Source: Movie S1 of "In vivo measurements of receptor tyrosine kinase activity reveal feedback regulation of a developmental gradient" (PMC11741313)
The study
The authors build pYtag biosensors into the fly's own receptor genes. They use one on Torso, the receptor of the terminal patterning system that specifies the two ends of the early syncytial embryo, and compare receptor activity with downstream ERK signalling.

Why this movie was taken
It is the wild-type, higher time-resolution recording of the Torso sensor. Torso carries an added ITAM sequence; when this is phosphorylated it recruits fluorescent Clover-ZtSH2 to the membrane, so local Clover signal is used as the readout of Torso activity. One channel is shown in false colour (black/purple low, yellow/white high; scale 205 to 688). The view is the posterior part of one live embryo, with the tip at the right. Autofluorescent yolk granules can appear as bright round spots. Confocal, one frame every 3 min, clock in hh:mm from 00:00 to 00:57; each frame is labelled with its nuclear cycle (NC11 to NC14). Probably a maximum projection. Scale bar 50 µm.

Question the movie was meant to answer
Where in the posterior of the embryo is Torso active, and how do the strength and extent of the signal behave from NC11 to NC14?

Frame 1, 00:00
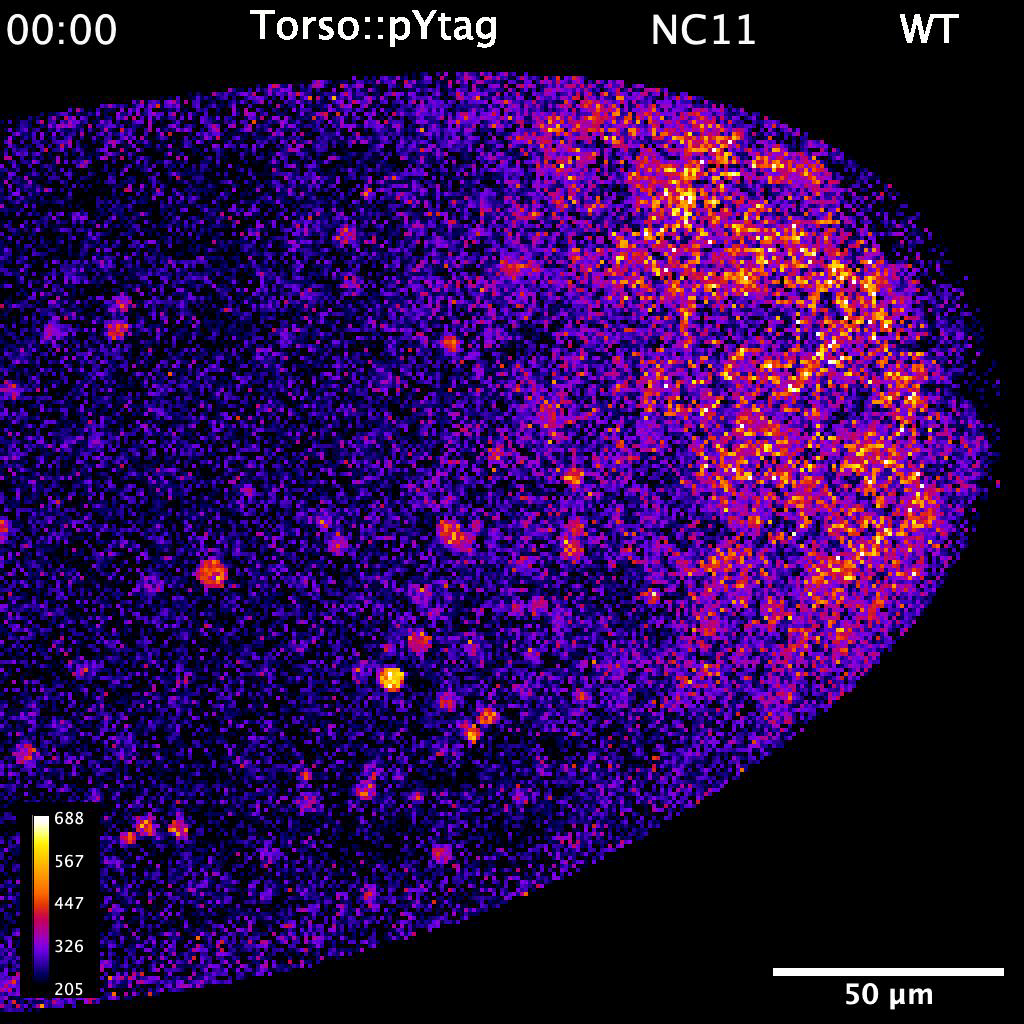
The embryo is still a syncytium in NC11: its nuclei share one cytoplasm beneath a common plasma membrane, so the ends must be specified by signals from outside that membrane. From other work, Torso and its ligand Trunk are both made throughout the embryo, yet Torso is activated only at the ends, because Torso-like is confined to the poles and Trunk builds up outside the membrane with its help; how it does so is still debated (PMC4640135). Receptors near the source capture the ligand, which helps confine its spread. Bound Torso dimerises, phosphorylates itself and drives Ras-ERK signalling, which relieves Capicua repression of *tailless* and *huckebein*. Here, active Torso also phosphorylates its added ITAM and recruits Clover-ZtSH2 to the membrane, so the movie probes receptor activity itself, upstream of ERK.

Torso is already active over the posterior cap. Clover is strongest within roughly 80 µm of the tip and fades to near background toward the middle of the embryo without a sharp border, as expected for a graded ligand supply. The active zone reaches farther along one flank, which may reflect embryo orientation. Its mottled texture could be membrane folds or simply noise. The extreme tip is dimmer even than the inactive middle of the embryo, perhaps because pole cells cover it or the curved surface leaves the imaged volume. Scattered round spots outside the cap are probably yolk autofluorescence, not receptor activity.

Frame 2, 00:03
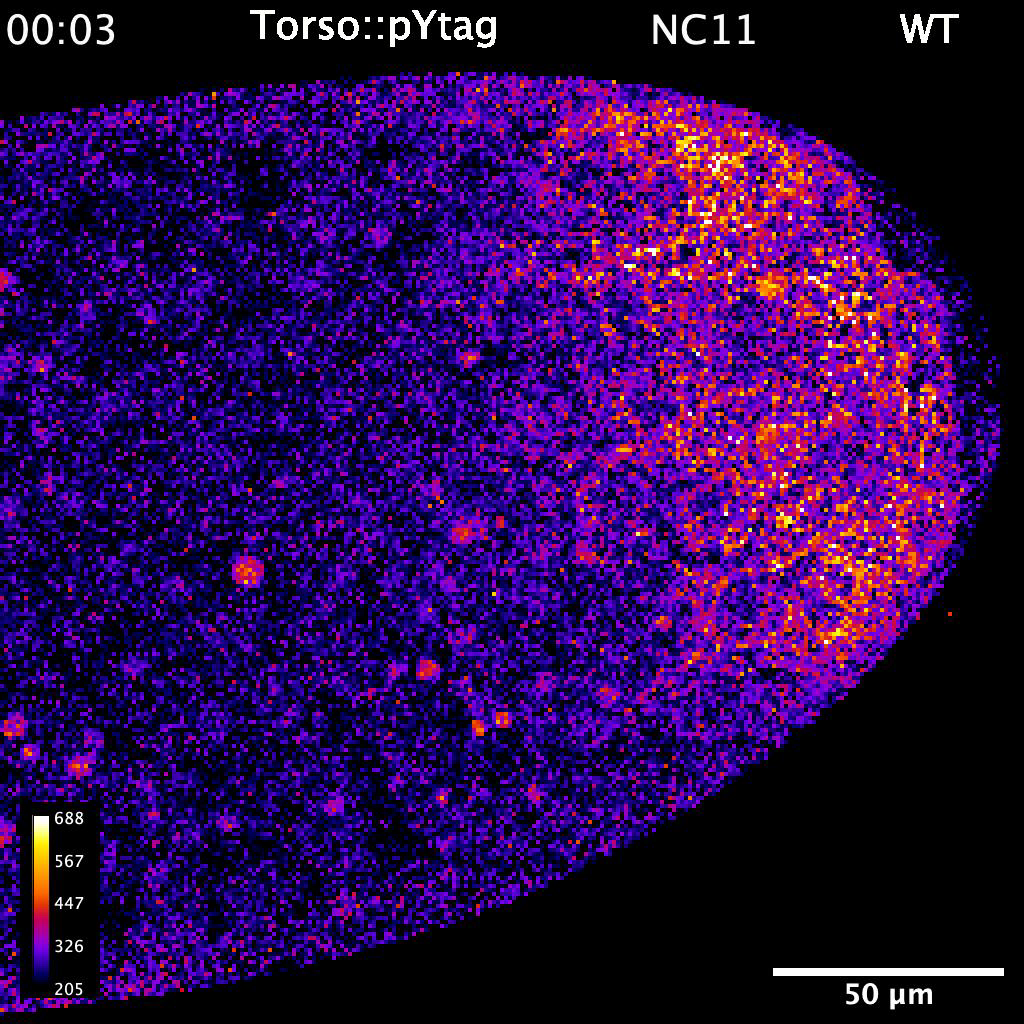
Torso activity over the posterior cap holds at about the same strength and extent through these three minutes of NC11. Clover remains highest in the cap and still fades gradually toward the middle of the embryo. The bright patches rearrange, but no more than pixel noise would allow, so they say little about local receptor clusters. Steady activity suggests that ligand supply and new receptor activation roughly balance dephosphorylation and receptor removal.

The embryo's contents are moving beneath this stable pattern. Several round granules shift about 3 to 8 µm toward the tip, while the brightest one dims or leaves the imaged depth. This supports the yolk interpretation. The cap's posterior edge also sits a few micrometres nearer the tip, narrowing the dim margin, while the embryo's outline barely changes. Cytoplasm and cortex may therefore be flowing together, as happens during syncytial cycles in other work, although a slight roll or focus change could contribute. This shift should not be read as spreading Torso activity.

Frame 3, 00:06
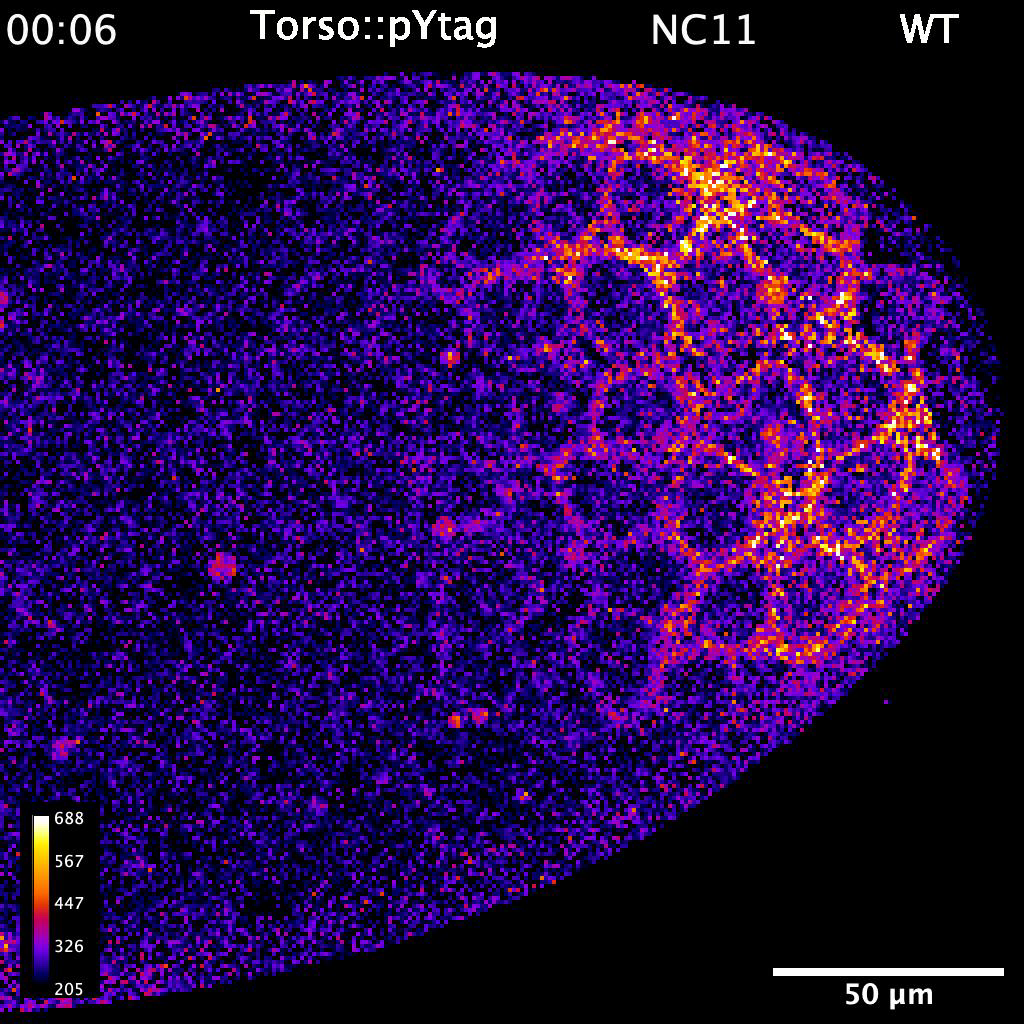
The embryo is folding its surface inward between neighbouring nuclei, and active Torso is now seen along those folds. Clover over the cap has gone from a diffuse haze to a mesh of polygons about 15 to 20 µm across with dim centres, a spacing that suits NC11 nuclei. These are probably the temporary metaphase furrows that, in other work, separate mitotic spindles in the syncytium. Torso, as a membrane protein, would be carried into them.

Brighter lines need not mean stronger receptor activation: steep, doubled membrane stacks more reporter into each pixel of a projection. Furrows should form beyond the cap too, yet only those near the pole are outlined, so ligand still limits where Torso is active. Faint mesh reaches about 120 µm from the tip on one flank, probably low activity that the diffuse pattern hid.

Yolk granules have reversed, moving about 4 to 6 µm away from the tip, and several have left view, consistent with back-and-forth cytoplasmic flow tied to the nuclear cycle.

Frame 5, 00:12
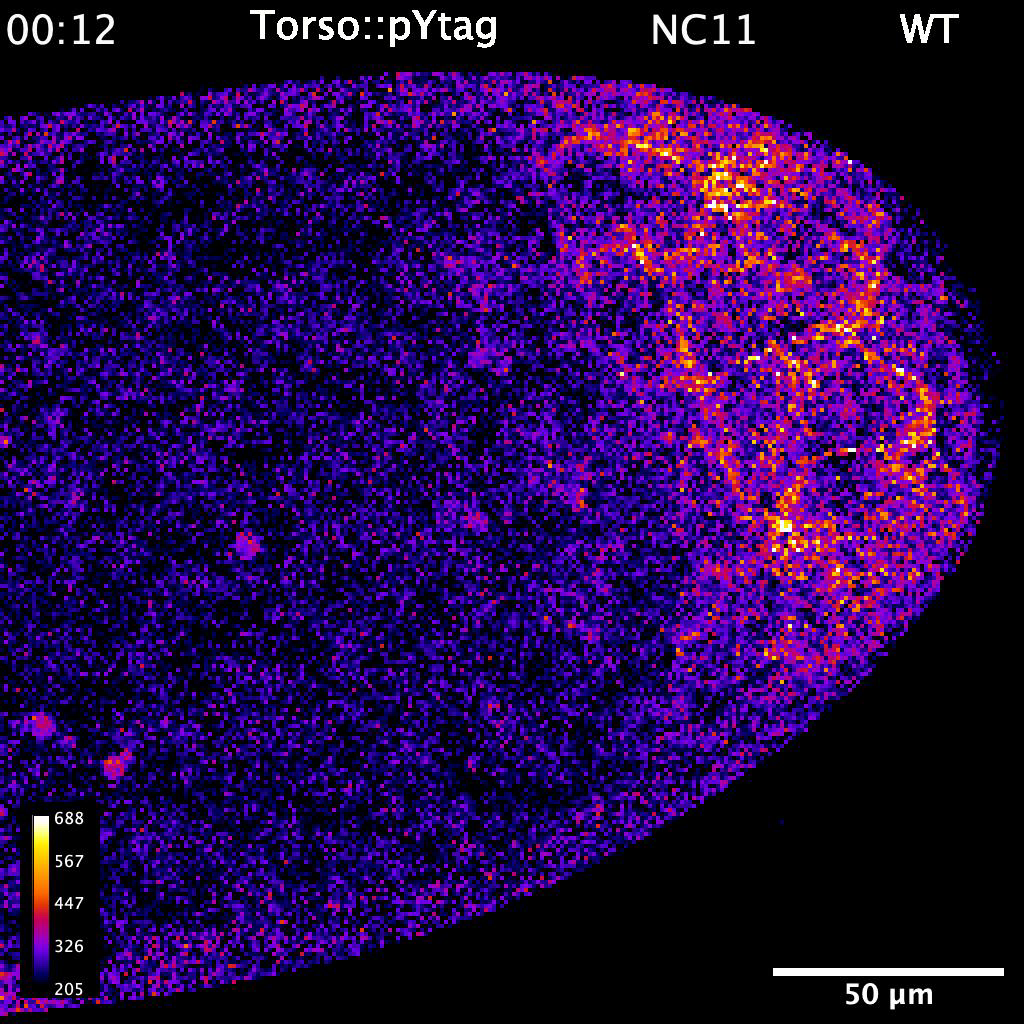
The embryo is taking its furrows back in, and active Torso returns with the membrane to the surface over the nuclei. By 00:09 the outer mesh has faded while outlines near the pole remain. By 00:12 most polygons have broken up, their dim centres have filled with diffuse Clover, and only line fragments and a few bright junctions persist. This supports temporary metaphase furrows, which in other work regress as anaphase and telophase proceed, although no nuclear marker confirms the stage.

Torso probably has not switched off. The cap stays bright, and losing steep, stacked membrane would weaken the lines without fewer active receptors. The faint mesh near 120 µm has mostly sunk into background, so the shorter apparent reach may likewise be a detection limit.

Yolk granules drift about 2 µm farther from the tip, then reverse by roughly 7 to 10 µm. The near-tip signal also shifts tipward, consistent with another cycle-linked flow of cytoplasm and cortex rather than spreading activation.

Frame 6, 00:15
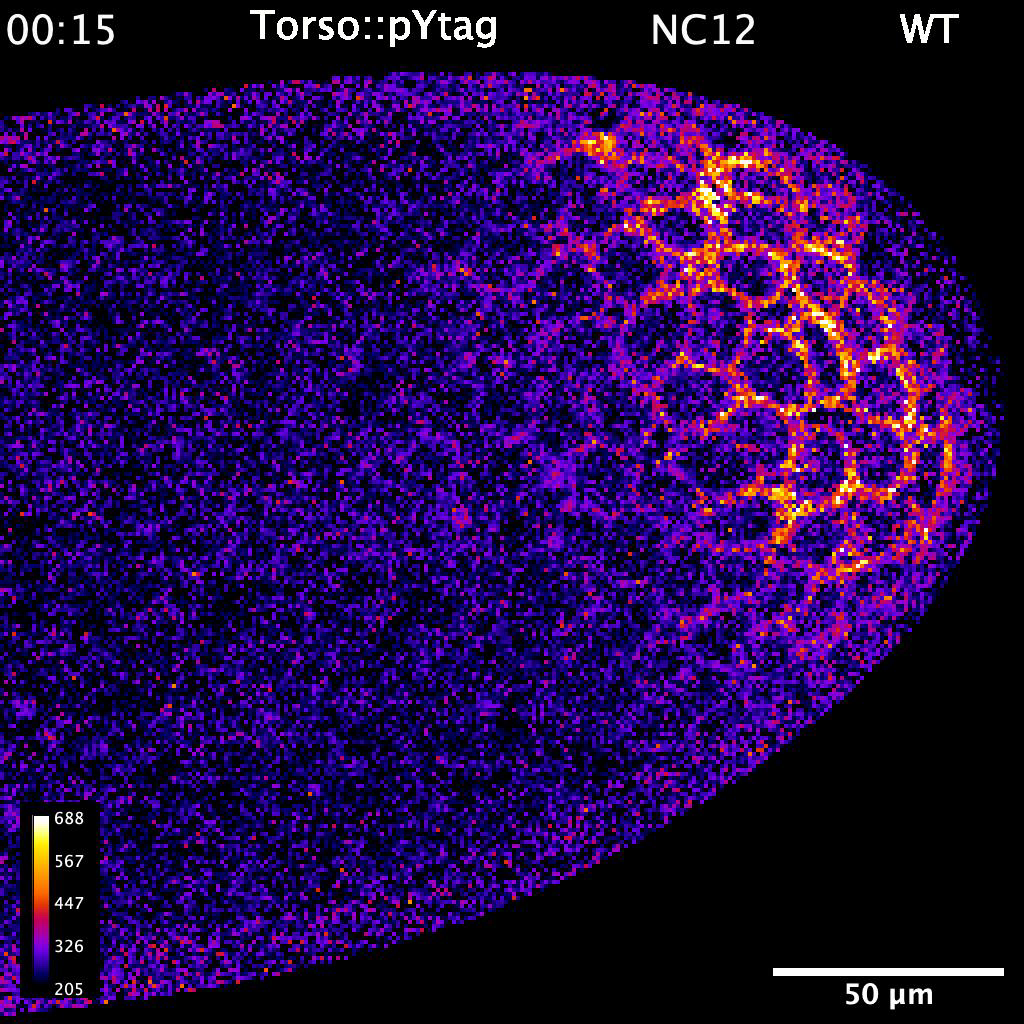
The embryo enters NC12 and outlines its nuclei with membrane again, placing active Torso along the new boundaries. Clover has gathered from the diffuse cap into sharp, rounded outlines with dim centres. Most are about 12 to 17 µm across, somewhat smaller than in NC11, as expected once nuclei have divided and must share the same surface. The rounded shapes and occasional gaps between neighbours suggest margins of early interphase buds, which in other work later deepen into metaphase furrows, but membrane depth is not visible here.

The brightest outlines match those of NC11, so Torso stayed active through the division. Faint outlines still reach almost 120 µm on the same flank, but the strong zone is tighter than it was under the 00:06 mesh: Clover falls to half its peak about 75 µm from the tip on that flank, against about 90 µm before, and about 57 instead of 73 µm along the middle of the cap. The zone may thus have begun to narrow, although membrane at a different stage of folding could also redistribute the signal. Brighter lines alongside dimmer centres fit such redistribution better than a general rise in activation.

The bright yolk granules have mostly left view, probably moving deeper.

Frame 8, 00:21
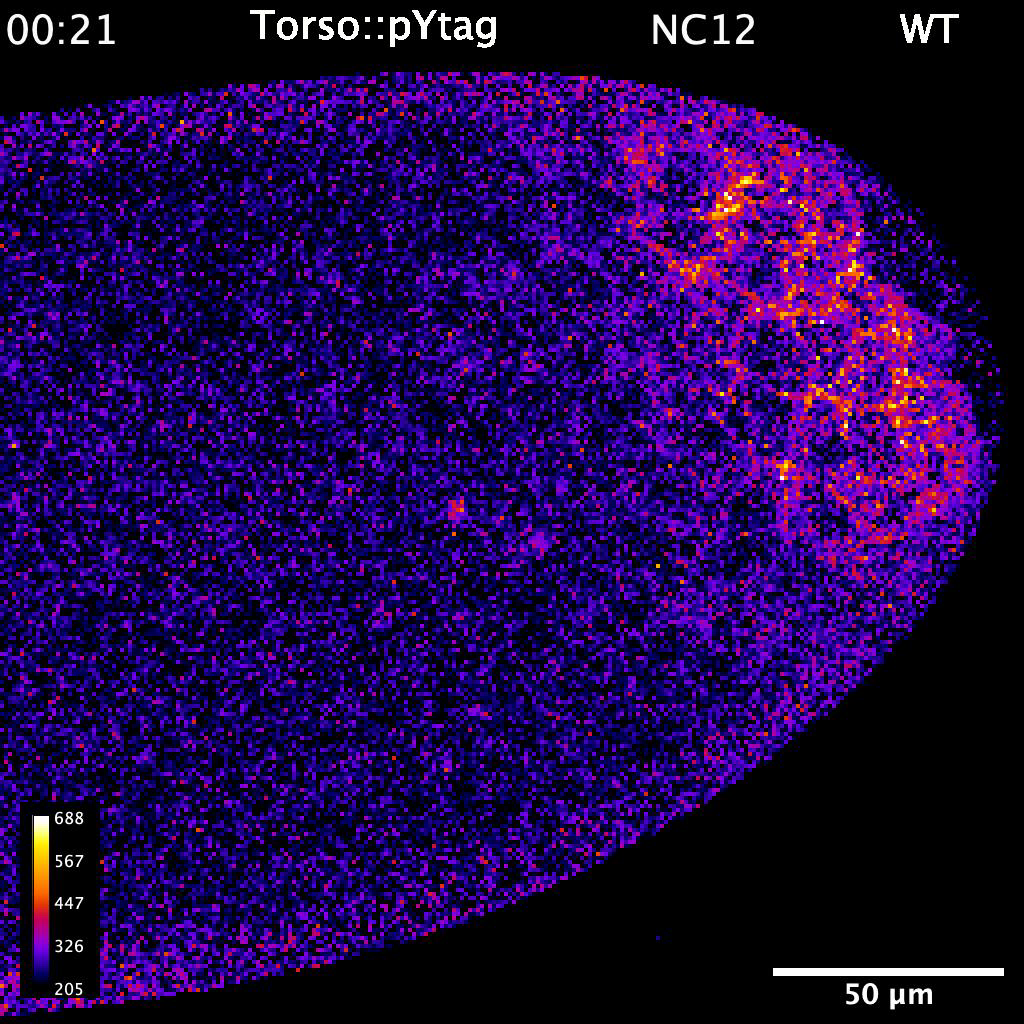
The embryo completes a second round of furrow building and withdrawal in NC12, with active Torso following its membrane. At 00:18, Clover outlines are thinner and more angular than the early rounded rims, probably metaphase furrows. Some dividing lines have faded, leaving apparently larger compartments, so withdrawal may already be starting unevenly. By 00:21 the mesh has broken into fragments and short bright junctions over a diffuse cap, as it did late in NC11. This repetition strengthens the link to the nuclear cycle, probably with nuclei leaving mitosis now.

Peak Clover falls and the faint outer mesh disappears, but the persistent cap shows that Torso remains active near the pole. Unstacking membrane can explain much of the dimming, though a real dip in receptor phosphorylation cannot be excluded. Along the middle of the cap the strong zone shortens by about 12 µm. Surviving bright junctions drift only about 2 to 4 µm tipward from 00:18 to 00:21, so cortical flow contributes little; lost contrast at the weak edge, as membrane unfolds there, is the likelier cause.

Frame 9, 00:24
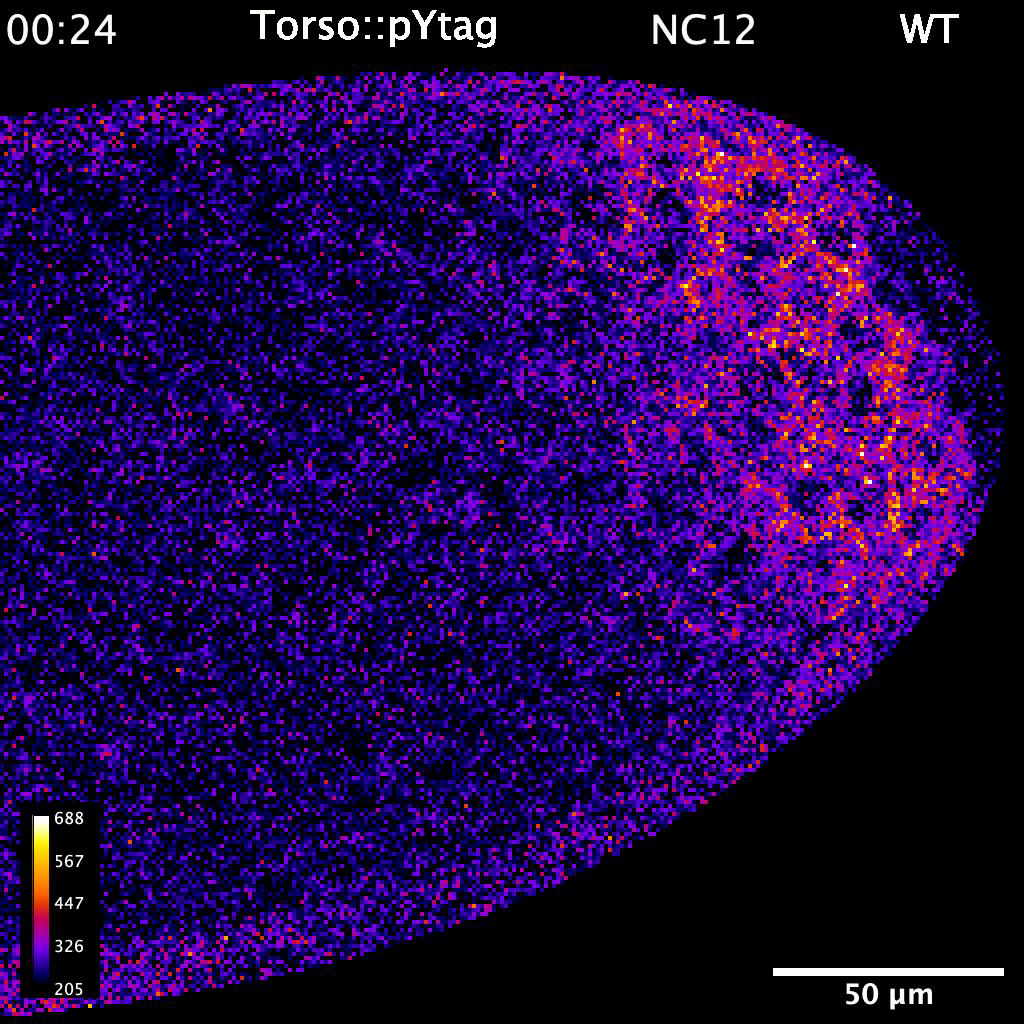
The embryo is probably leaving the NC12 division and beginning to reorganise its surface around more numerous nuclei, with Torso still active across the posterior cap. The short, bright furrow remnants of 00:21 give way to a more even Clover haze broken by small dim gaps, many only about 6 to 10 µm across. These could be new buds pushing up between daughter boundaries, finer than the NC12 outlines, but few are closed and the frame is still labelled NC12, so this remains tentative.

Active Torso is again detectable farther from the pole: along the middle of the cap, moderate Clover now reaches roughly 75 to 80 µm from the tip, where it had faded at 00:21, while the brightest spots are slightly weaker. Surviving patches drift back away from the tip by only about 2 to 4 µm, far less than the signal's regained reach, so membrane spreading out again is a likelier cause than returning cortical flow. So quick a return also argues against lost ligand supply as the cause of the earlier shortening. Some renewed receptor phosphorylation could contribute; without a membrane marker, the two cannot be separated.

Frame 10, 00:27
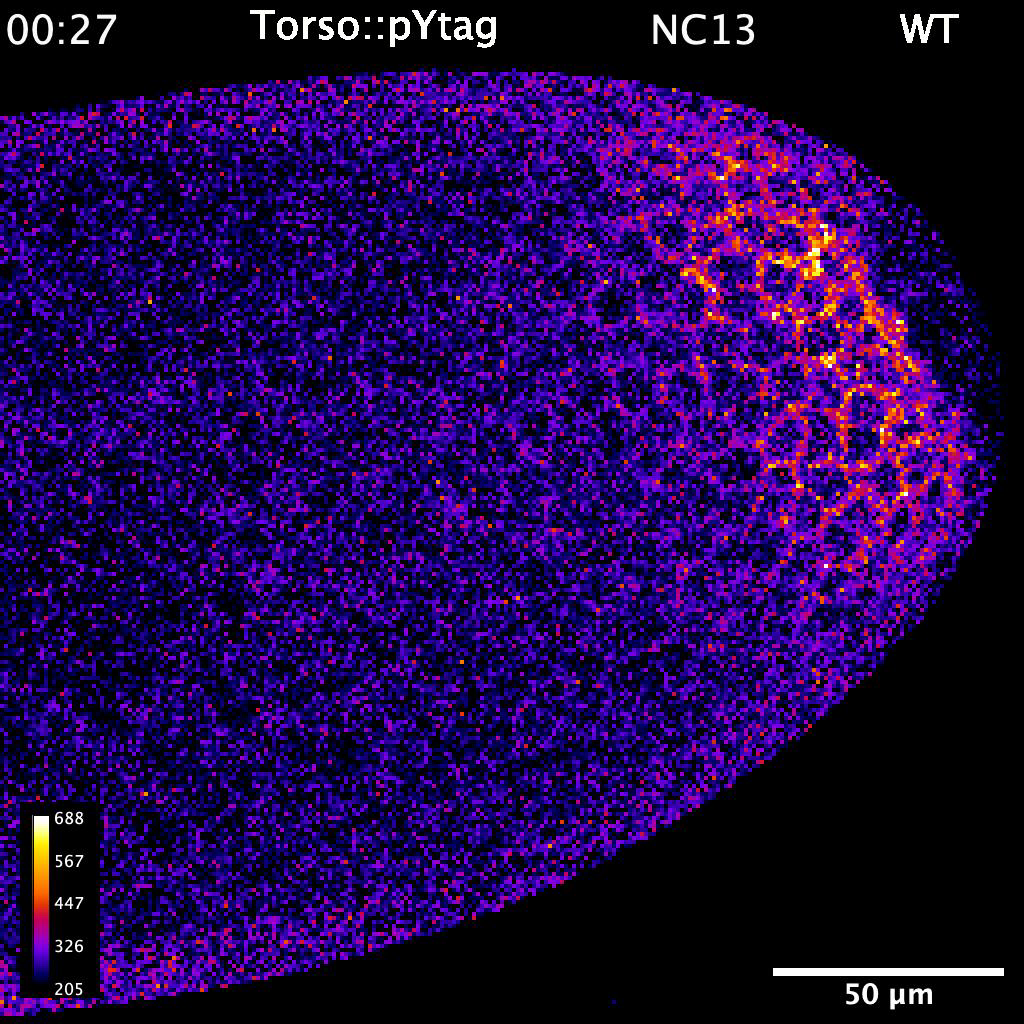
The embryo enters NC13 and rebuilds membrane boundaries around its more numerous nuclei, with active Torso collecting along them. The patchy haze of 00:24 has resolved into a mesh of mostly closed, dim-centred outlines, many about 9 to 12 µm across. They are smaller than in NC12 by roughly the factor expected when twice as many nuclei share the same surface. This supports reading the small gaps at 00:24 as emerging buds, although furrow depth still cannot be seen.

Torso activity has again persisted through a division around the pole: bright outlines lie mainly within about 70 µm of the tip, and faint rings extend to roughly 100 µm. Clover gathers into lines as compartment centres darken, while the cap's average signal hardly changes, so this is mainly redistribution with the membrane. The rebuilt mesh is weaker than its NC12 counterpart, however: its brightest outlines stand only about three quarters as far above background as those at 00:15. Smaller compartments pack more boundary into the same area, so fewer phosphorylated Torso receptors are a plausible reason, though shallower furrows or bleaching could contribute. A particularly bright line borders the dim tip, perhaps where somatic membrane turns steeply against the pole cells, rather than a separate site of receptor activation.

